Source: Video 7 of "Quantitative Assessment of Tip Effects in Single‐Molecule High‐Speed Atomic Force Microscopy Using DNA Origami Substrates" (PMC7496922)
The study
The authors use high-speed atomic force microscopy (AFM) to follow the protein streptavidin on biotin-modified DNA origami, and test whether the scanning tip influences binding at different line rates and set point ratios.

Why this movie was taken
It is one of a series at different scan settings. Cell-free sample: triangular DNA origami on mica, in excess streptavidin, incubated at least 1 h before imaging. Each triangle has three single-biotin sites (one at the centre of each side, or trapezoid) and three biotin-pair sites (one at a corner of each trapezoid). Brighter means higher; streptavidin on the origami appears as small bright spots. Single panel, 1 × 1 µm, free amplitude 3.3 nm. The clock runs from 7 to 606 s over 83 frames, about 7.3 s each, which fits a 70 Hz line rate at 512 lines. The set point ratio is probably 0.7, from file order (unsure). Scale bar 200 nm.

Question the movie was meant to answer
Does streptavidin occupancy of the single- and paired-biotin sites change during about 10 min of continuous scanning, and if so, how?

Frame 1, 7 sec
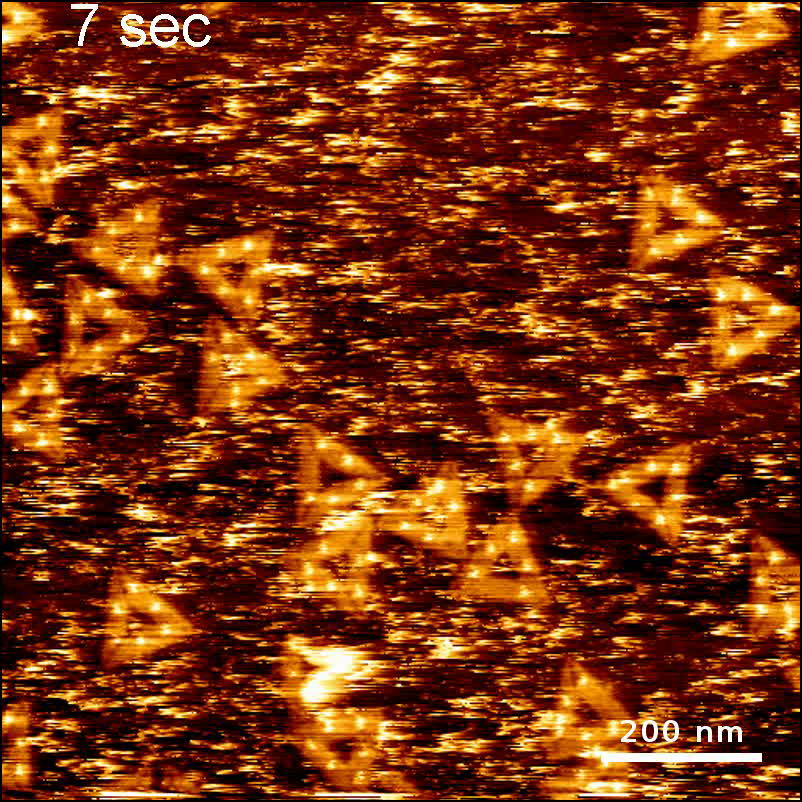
The system is a set of single-protein docking boards. Each folded DNA triangle lies flat on mica and holds biotin at six known places: single biotins at the middle of each side and biotin pairs at one corner of each trapezoid. Streptavidin, a tetramer roughly 5 nm across with four biotin pockets, normally binds biotin almost irreversibly. A pair can hold it through two pockets, so losing one contact need not release it, whereas a single biotin gives only one hold. The experiment asks whether repeated tapping by the tip dislodges bound protein, and whether excess streptavidin refills the emptied sites.

After at least an hour of incubation, the boards are already well loaded. Many complete triangles carry about four to six discrete spots along their sides and near their corners, as expected for one streptavidin per site, though some sites look empty. One frame cannot tell whether those never bound, lost their protein or lack a working biotin.

The mica between triangles is covered with short streaks along the scan lines, probably loosely adsorbed streptavidin that moves between successive lines, so the reservoir for rebinding seems plentiful. One triangle low in the field is partly buried under a tall mass, probably aggregated protein, which hides its sites.

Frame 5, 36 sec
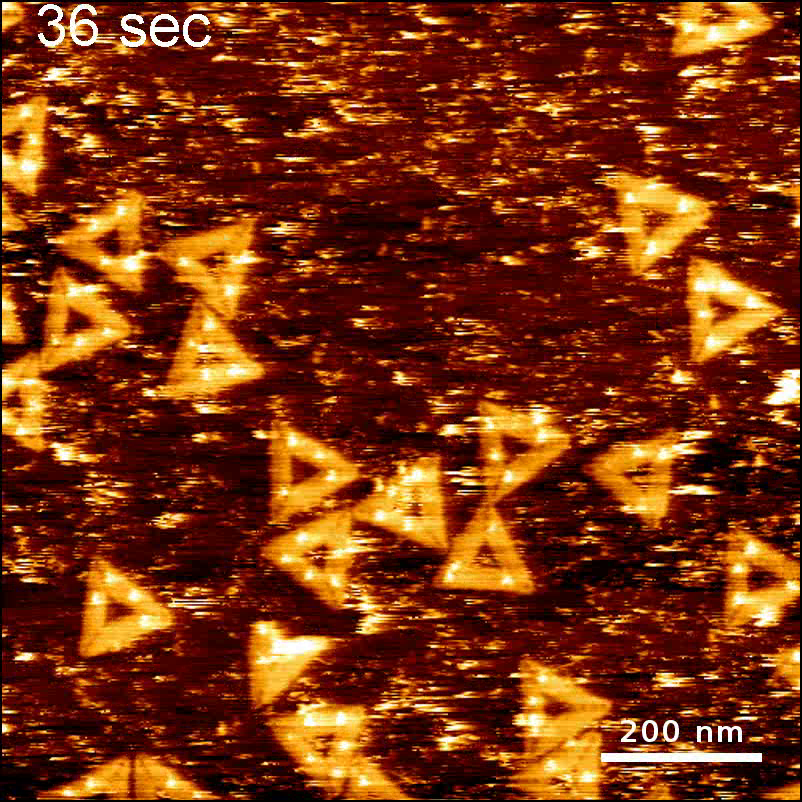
Bound streptavidin is coming off the boards as scanning begins, mainly from the single biotins. The single sites can be told from the pairs because one spot type sits near the middle of each side and the other near a corner. On sixteen boards I can follow, filled mid-side (single) positions fall from 40 of 48 to 23 by 36 s with no clear gains, while corner (paired) positions fall only from 42 to 38. Surviving spots stay sharp beside emptied positions on the same board, so weaker resolution alone does not explain this.

The isolated triangle low on the left shows it: its lower-left corner spot goes by about 22 s and the spot in the middle of its lower side by 29 s, while that side's right-hand corner keeps its protein. The lowest central board loses two mid-side spots by 22 s and keeps its three corner spots. After an hour in excess protein, a drop this sudden is unlikely to be spontaneous release, which is about one per million seconds for biotin (PMC11475364), so the tip is the probable cause. A single hold should give way before a double one.

The protein streaks on mica thin out, which sweeping by the tip or better tip tracking could explain. Several boards also turn by roughly 10°, so their attachment to mica allows sliding.

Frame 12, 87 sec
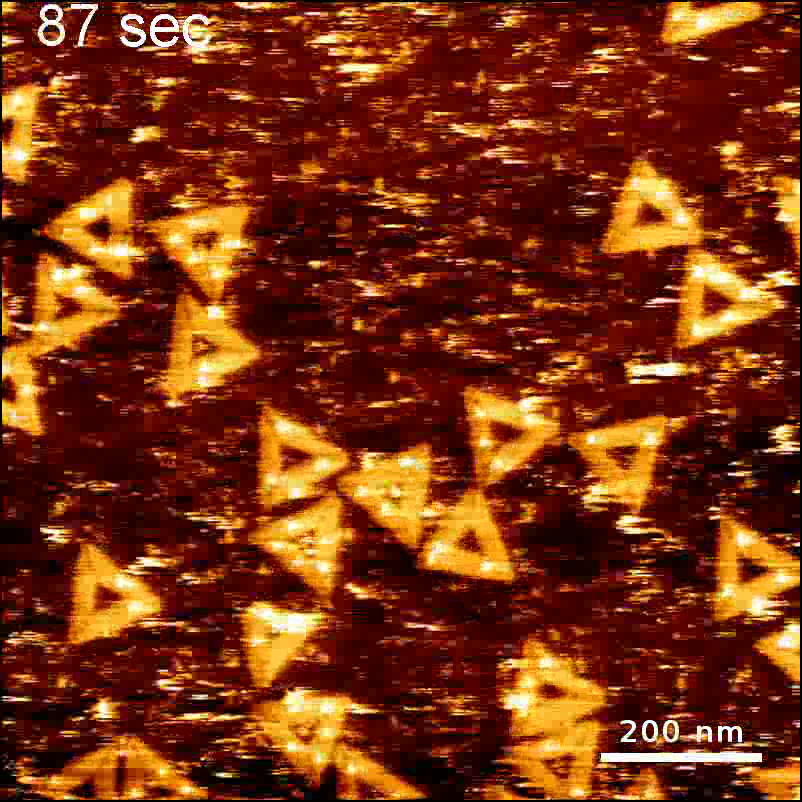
Single-biotin sites are now exchanging streptavidin while the DNA boards begin to pivot. Filled mid-side positions stay near 20 of 48 through the interval, with about nine losses and seven refills, so the early fall has slowed and excess protein is replacing some of what leaves. The board right of centre has lost all three mid-side spots by 51 s. On the isolated board the left mid-side spot and the paired site near its upper-left corner are empty by 58 s, and the lowest central board loses its apex corner spot by about 44 s, so pairs are not immune. Most corner spots persist.

Upper right, a triangle keeps roughly its angle through 65 s, then turns 15 to 20° clockwise from 73 s. The paired-site spot on the left part of its lower side disappears in the same frame. A single push by the tip could do both, though one coincidence does not prove it. The board right of centre turns about 13° clockwise by 73 to 80 s, and the leftmost complete board of the upper-left group turns about 18° counterclockwise by 51 s. Neighbours stay nearly fixed, so this is not drift. The ionic contacts between DNA and mica are probably weak enough for heat or the tip to turn a whole board.

The tall mass repeatedly spreads and shrinks, so it is mobile rather than steadily removed, and streaks on mica remain plentiful.

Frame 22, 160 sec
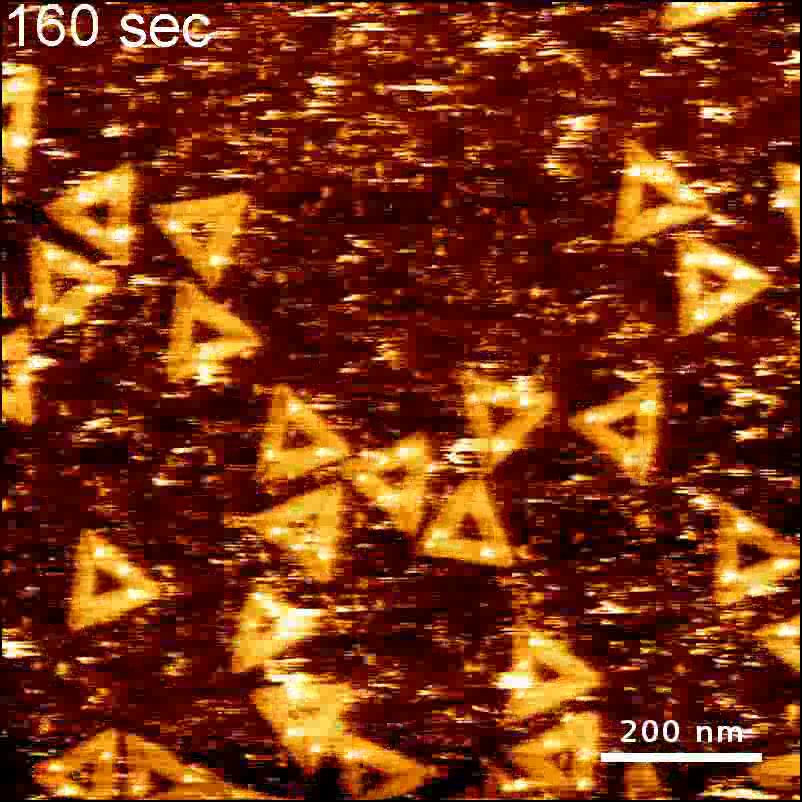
Streptavidin exchange continues at a slower net loss, and the boards switch between orientations rather than turning steadily. Filled mid-side positions slip from 21 to 18 of 48 and corner positions from 36 to 33, with both releases and refills at each type. The lower-left member of the central group loses two mid-side spots, one by 95 s and one by 139 s. The isolated board does the reverse at 160 s: the paired site near its upper-left corner, empty since 58 s, carries protein again. A refilled site still has a working biotin, so its earlier emptiness was loss of protein rather than of the docking strand. The lowest central board keeps both of its lower corner spots.

The upper-left board of the central group turns about 18° clockwise by 124 s and rests near 12° by 153 s, carrying its three corner spots with it. The upper-right board swings back by about 13° between 124 and 139 s. The board right of centre rocks back and forth by about 10°. Reversals in both directions suggest weak mica contacts that break and re-form, with heat or tapping supplying the push; a constant sideways drag alone would not explain them.

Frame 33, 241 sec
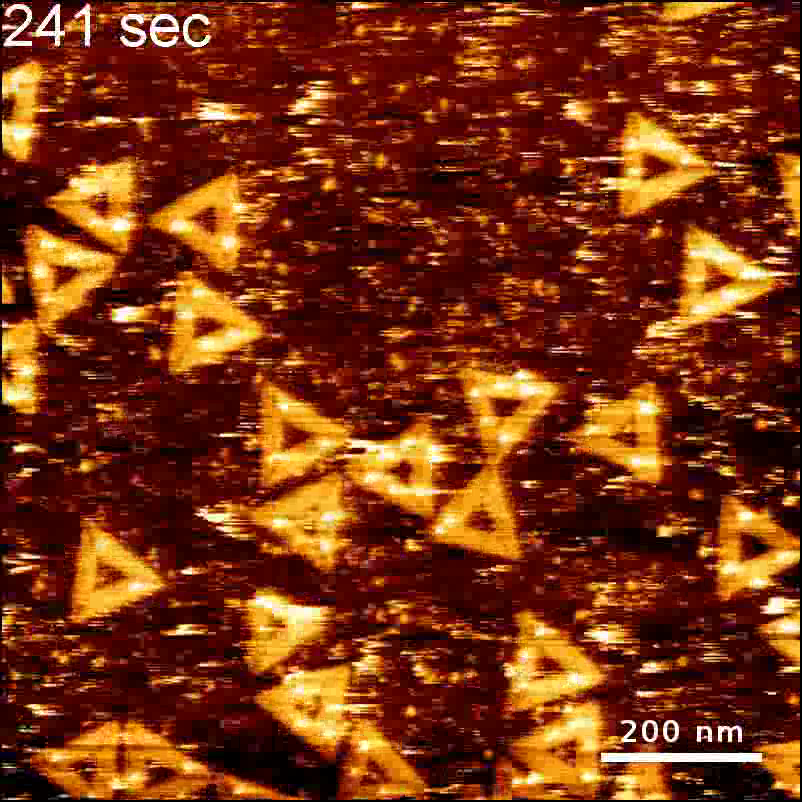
Capture now slightly outpaces release, so the boards gain streptavidin overall: mid-side positions rise from 18 to 21 of 48 and corner positions from 33 to 36. The leftmost complete board of the upper-left group picks up a spot in the middle of its left side by 175 s and keeps it, as expected for free protein finding an emptied biotin. Release continues elsewhere. The isolated board loses its upper mid-side spot at about 168 s, and the lowest central board loses the spot at its lower-right corner between 182 and 190 s, leaving only the lower-left corner clearly filled. That corner is a paired site, so two biotins slow release without preventing it.

The DNA boards keep hopping. The upper-left one turns about 20° counterclockwise between 190 and 197 s and stays there, with its bright spots turning with it. The board right of centre is turned clockwise near 200 s, then swings back some 20° by 226 s. The upper-left central board drops its 12° turn by 226 s. The upper-right board completes its return by about 200 s and ends some 30 nm farther from its neighbour, so boards slide as well as pivot. Quick turns between pauses fit mica contacts that let go and re-form.

The tall mass still covers the upper and right parts of its board, so those sites cannot be counted.

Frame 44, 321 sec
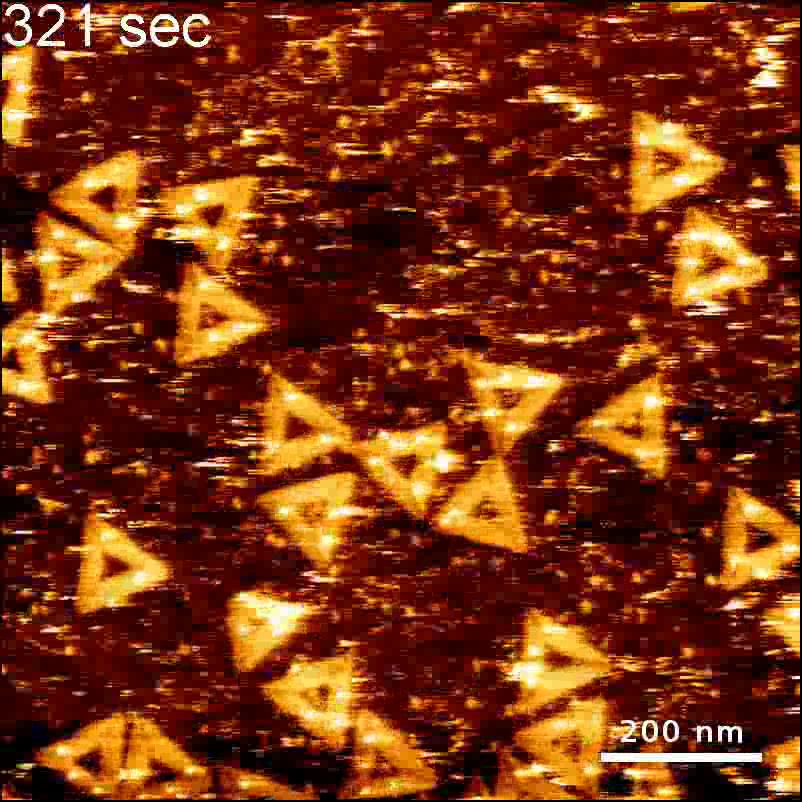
Release and recapture of streptavidin are close to balance, with about ten losses and nine gains at mid-side positions, leaving 20 of 48 filled, and corner positions steady near 37. The upper-left board regains two mid-side spots at about 248 s, single biotins that had emptied near 150 s. Repeated loss and refilling at the same place is what a reversible single hold under tapping, with free protein nearby, should give.

The isolated board gains a compact raised spot on its lower side by 285 to 292 s, but it sits at the outer edge of the DNA, about 15 nm outside the line of biotin sites. It is therefore probably protein stuck to the DNA edge rather than recapture by the site emptied at 29 s, which stays bare.

The boards keep pivoting. The upper-left one that turned earlier swings back clockwise by about 260 s, so its previous angle was only another temporary rest. The lower triangle of the central pair keeps its angle until 307 s, then turns about 12° clockwise by 314 to 321 s with raised spots still on it. The board just right of the isolated triangle slides sideways by about 30 nm beyond the field's drift and is largely covered by tall material, so its sites cannot be counted.

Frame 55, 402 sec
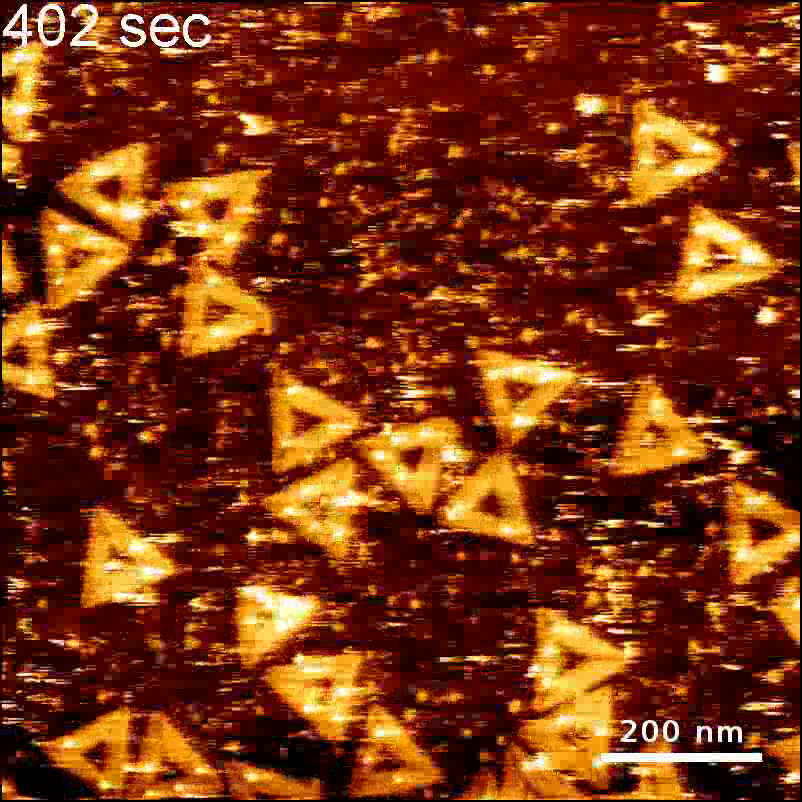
Streptavidin keeps exchanging, with single and paired sites moving in opposite directions: mid-side positions rise to 23 of 48 and corner positions fall from 37 to 33. The lowest central board refills its lower-right corner at about 387 s, nearly 200 s after it emptied, and keeps it, so that biotin pair had stayed usable. The isolated board loses the paired site near its upper-left corner at about 343 s and regains its upper mid-side spot at 365 s. The raised material on its lower side stays at the outer DNA edge, off the biotin line.

The board right of centre now turns by gradual creep: it pivots counterclockwise through several intermediate angles, reaching roughly 40° by 402 s, and slides 20 to 30 nm from its earlier place. Its mica contacts may be releasing a few at a time. Same-direction turning makes a tip push plausible, but slow thermal wandering would also fit, especially as the upper-left board of the central group turns about 14° clockwise at 328 s and has returned by 402 s. In the bottom-left pair, whose boards have lain side by side since they came into view, the gap opens into a wedge by about 387 s.

On the small central board, tall material at its right-hand corner shrinks to scan-line streaks by about 372 s. It overhung the DNA edge, so it was more likely loosely held protein than a biotin-bound streptavidin.

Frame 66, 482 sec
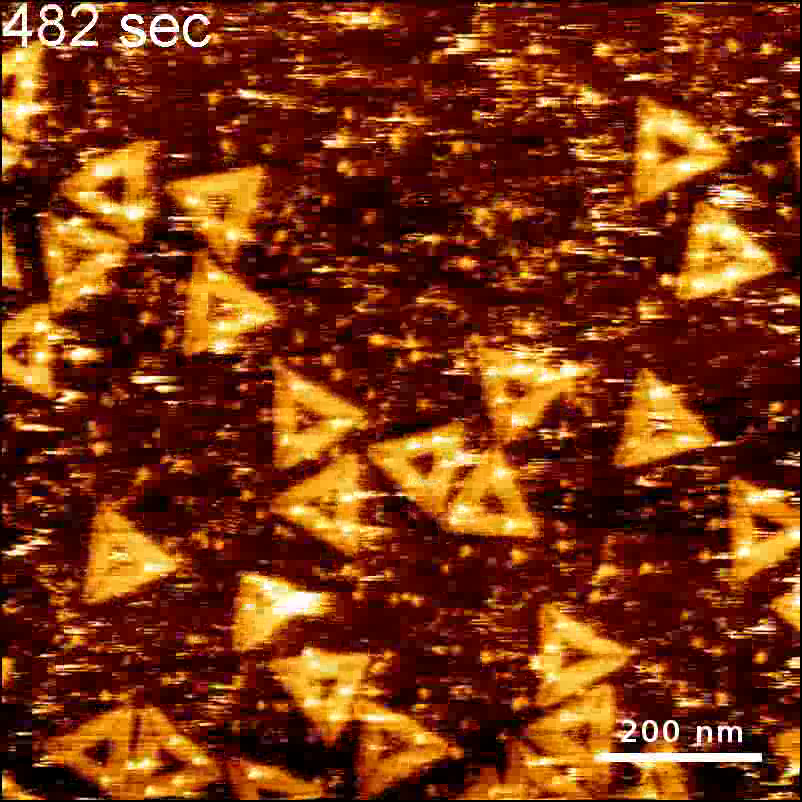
The boards hold about as much streptavidin at 482 s as at 402 s (mid-side positions 23 and 22 of 48, corner positions 33 and 33), but this steady level hides turnover, with six to eight losses and similar gains at each type. The isolated board loses its upper mid-side spot again at about 423 s, its second release from that single biotin. The raised material on its lower outer edge also clears by about 445 s, as loosely adsorbed protein would. On the lowest central board both lower corners stay filled.

The DNA boards keep rearranging. The small central board rocks counterclockwise by 416 s, swings about 15 to 20° clockwise by 460 s, then turns partly back and slides some 15 nm until it lies against the board to its lower right. In the bottom-left pair, the wedge-shaped gap that opened earlier narrows between about 453 and 482 s, so the right-hand board returns to lie side by side with its neighbour. Reversals favour weak mica contacts over steady drag, and crowding may now limit further turning.

The tall mass shifts repeatedly and retreats to the right corner of its board, exposing much of the DNA without countable spots.

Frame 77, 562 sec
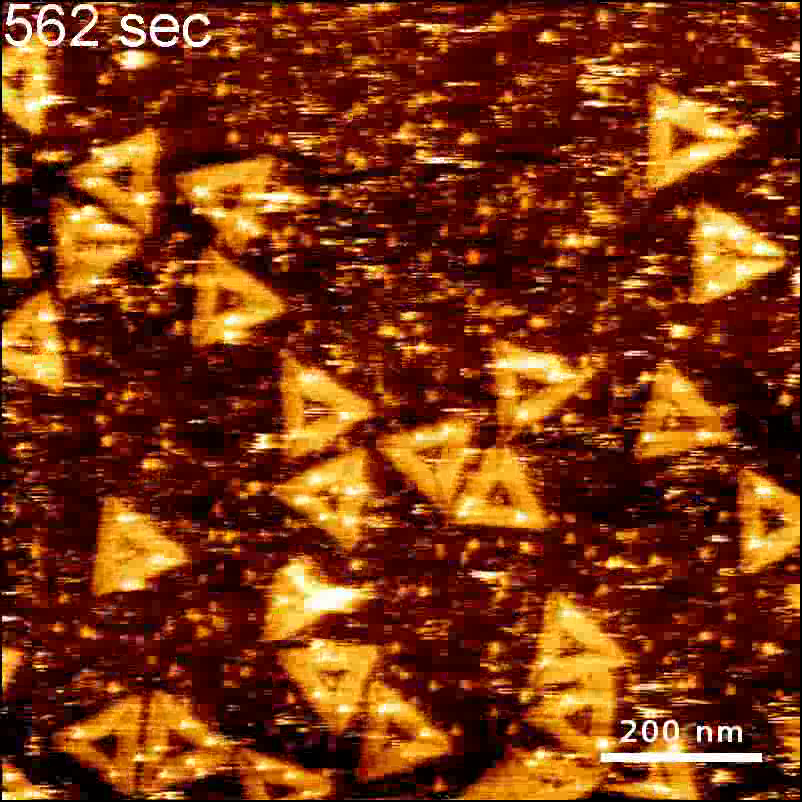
The boards reach their lowest streptavidin load, mainly because single sites empty: filled mid-side positions drop from 22 to 14 of 48 by about 504 to 511 s and recover only to 17 by 562 s, while corner positions ease from 33 to 30. In the lower-right pair, the upper board turns about 17° clockwise by 504 to 511 s, and the bright protein on its left side, bound and loose together, disappears around the same turn. Some sites fill again. The isolated board regains the paired site near its upper-left corner at 511 s, and the lower-left central board regains its upper mid-side spot at about 518 s. Recovery shows that emptied biotins are not used up.

The DNA boards keep rearranging. The board carrying the tall mass turns about 20° clockwise, mainly between 533 and 548 s, and slides roughly 30 nm beyond the shared drift. The mass remains at its right corner, so at least part of it probably clings to this board rather than to the mica. The upper right-hand board of the central group turns 15 to 20° clockwise by about 504 s. The lower board of the upper-right pair turns counterclockwise between about 533 and 548 s. The bottom-left pair remains side by side. Turns of different boards at different times and in both directions again favour local release from mica over one common drag.

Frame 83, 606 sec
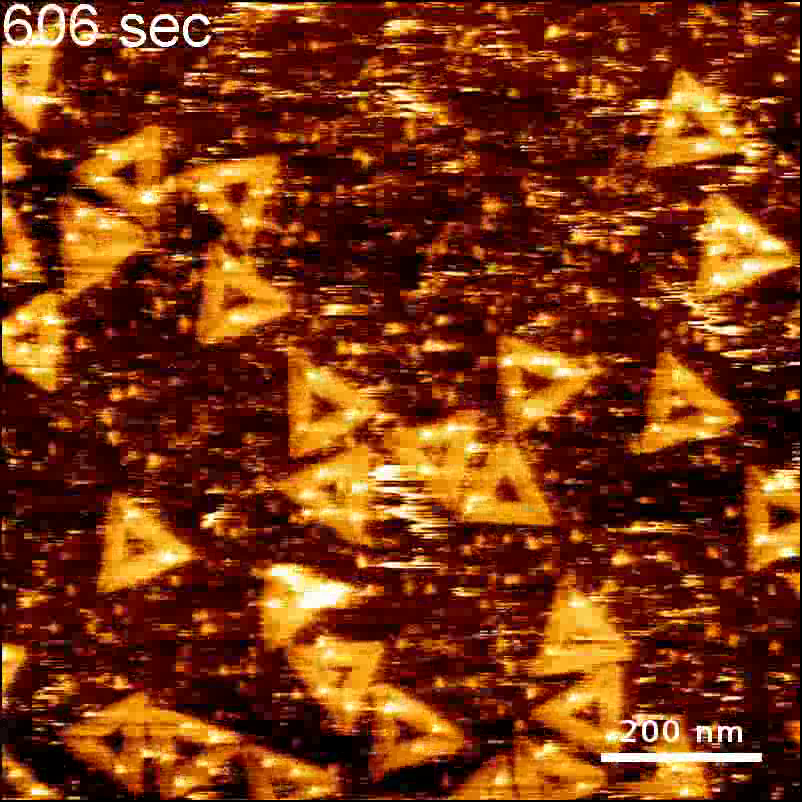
Streptavidin partly recovers at the single sites over these last 44 s, with filled mid-side positions rising from 17 to 21 of 48 while corner positions hold near 31. The upper-right board swings about 18° clockwise by 577 s and regains a left mid-side spot at about 584 s, so turning does not stop capture. The lowest central board loses its lower-right corner spot between 591 and 599 s. It is absent in the last two frames, too short a time to call lasting.

The boards themselves keep turning. The upper board of the lower-right pair turns counterclockwise by 584 s, then swings back against its neighbour by 606 s, so close packing did not lock it in place. The board with the tall mass reverses its earlier clockwise turn by about 592 s, and the mass moves with it, which supports attachment to the DNA.

Across ten minutes, bound streptavidin has not been stable at all sites. Mid-side (single) positions end near 44% filled, from 83% at 7 s, and corner (paired) positions near 65%, from 88%. Only 2 of 48 single sites, but 18 of 48 paired sites, stay filled without a clear break. The second biotin therefore appears to protect bound protein, though it does not make it permanent.

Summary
Streptavidin docks on biotins carried by DNA origami triangles, while cation-mediated contacts probably hold the DNA on mica. At 7 s, after at least an hour with excess protein, most sites are filled. Mobile material, probably loosely adsorbed streptavidin, crosses the mica throughout and can refill emptied sites.

Two things then happen together. Streptavidin leaves many sites soon after scanning starts, chiefly single biotins in the first 50 s, and afterwards sites empty and refill. On the lowest central board a corner site empties at 190 s, refills at 387 s and is empty again from 599 s. The leftmost complete board of the upper-left group gains a mid-side spot at 175 s and keeps it.

The boards also slide and turn. The upper-right triangle turns 15 to 20° from 73 s, swings back by about 200 s and turns again by 577 s. The board right of centre creeps about 40° by 402 s. Bound spots turn with their boards, so position on the board, not in the field, identifies each site.

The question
Yes, occupancy changes, and differently for the two site types. On sixteen boards (48 sites of each type, told apart by mid-side or corner position), single sites fall from 83% filled at 7 s to 48% at 36 s, then vary between about 30 and 50% and end at 44%. Paired sites fall from 88% to 79% at 36 s and about 70% by 160 s, ending at 65%. Positions on the boards without a biotin site look filled about 5% of the time.

A filled single site empties about 2.5 times as often as a filled paired site (roughly one loss per 150 s against one per 380 s). Only 2 single sites stay filled without a clear break, against 18 paired ones. At least 25 single and 16 paired sites that were filled at the start lose protein and later fill again. These rates ignore breaks under about 20 s, and loose protein near some sites adds error.

The movie does not show the cause. A sharp fall at the start of scanning, after an hour of incubation, points to the tip, since spontaneous release is far slower. In another high-speed AFM study, single-biotin sites lost about 40% of their occupancy and two-biotin sites no more than 10% (PMC11475364). In a slower scan from this series (51 s per frame), most spots look unchanged to 307 s by eye, but its settings differ.

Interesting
1. One paired site on the upper-right board empties in the frame when that board first turns (73 s), and the lower-right board loses protein from its left side around its turn (about 500 s). One tip push may do both. I am sure of the timing, unsure of the link. Comparing turns and losses across many boards, and pausing the scan, would test it.

2. The emptied sites refill slowly, often after minutes, despite plentiful protein. Tapping may knock off arriving streptavidin before it binds, or the protein on mica may be poorly available. I am unsure which. Varying streptavidin concentration and tapping force separately would tell.

3. Eight of the sixteen boards show one arrangement of sites and eight its mirror image, so boards probably landed on either face and the biotin linkers can reach protein from both. I am fairly sure of the two layouts, less of the reason. Loss rates compared between the two layouts would show whether the face matters.

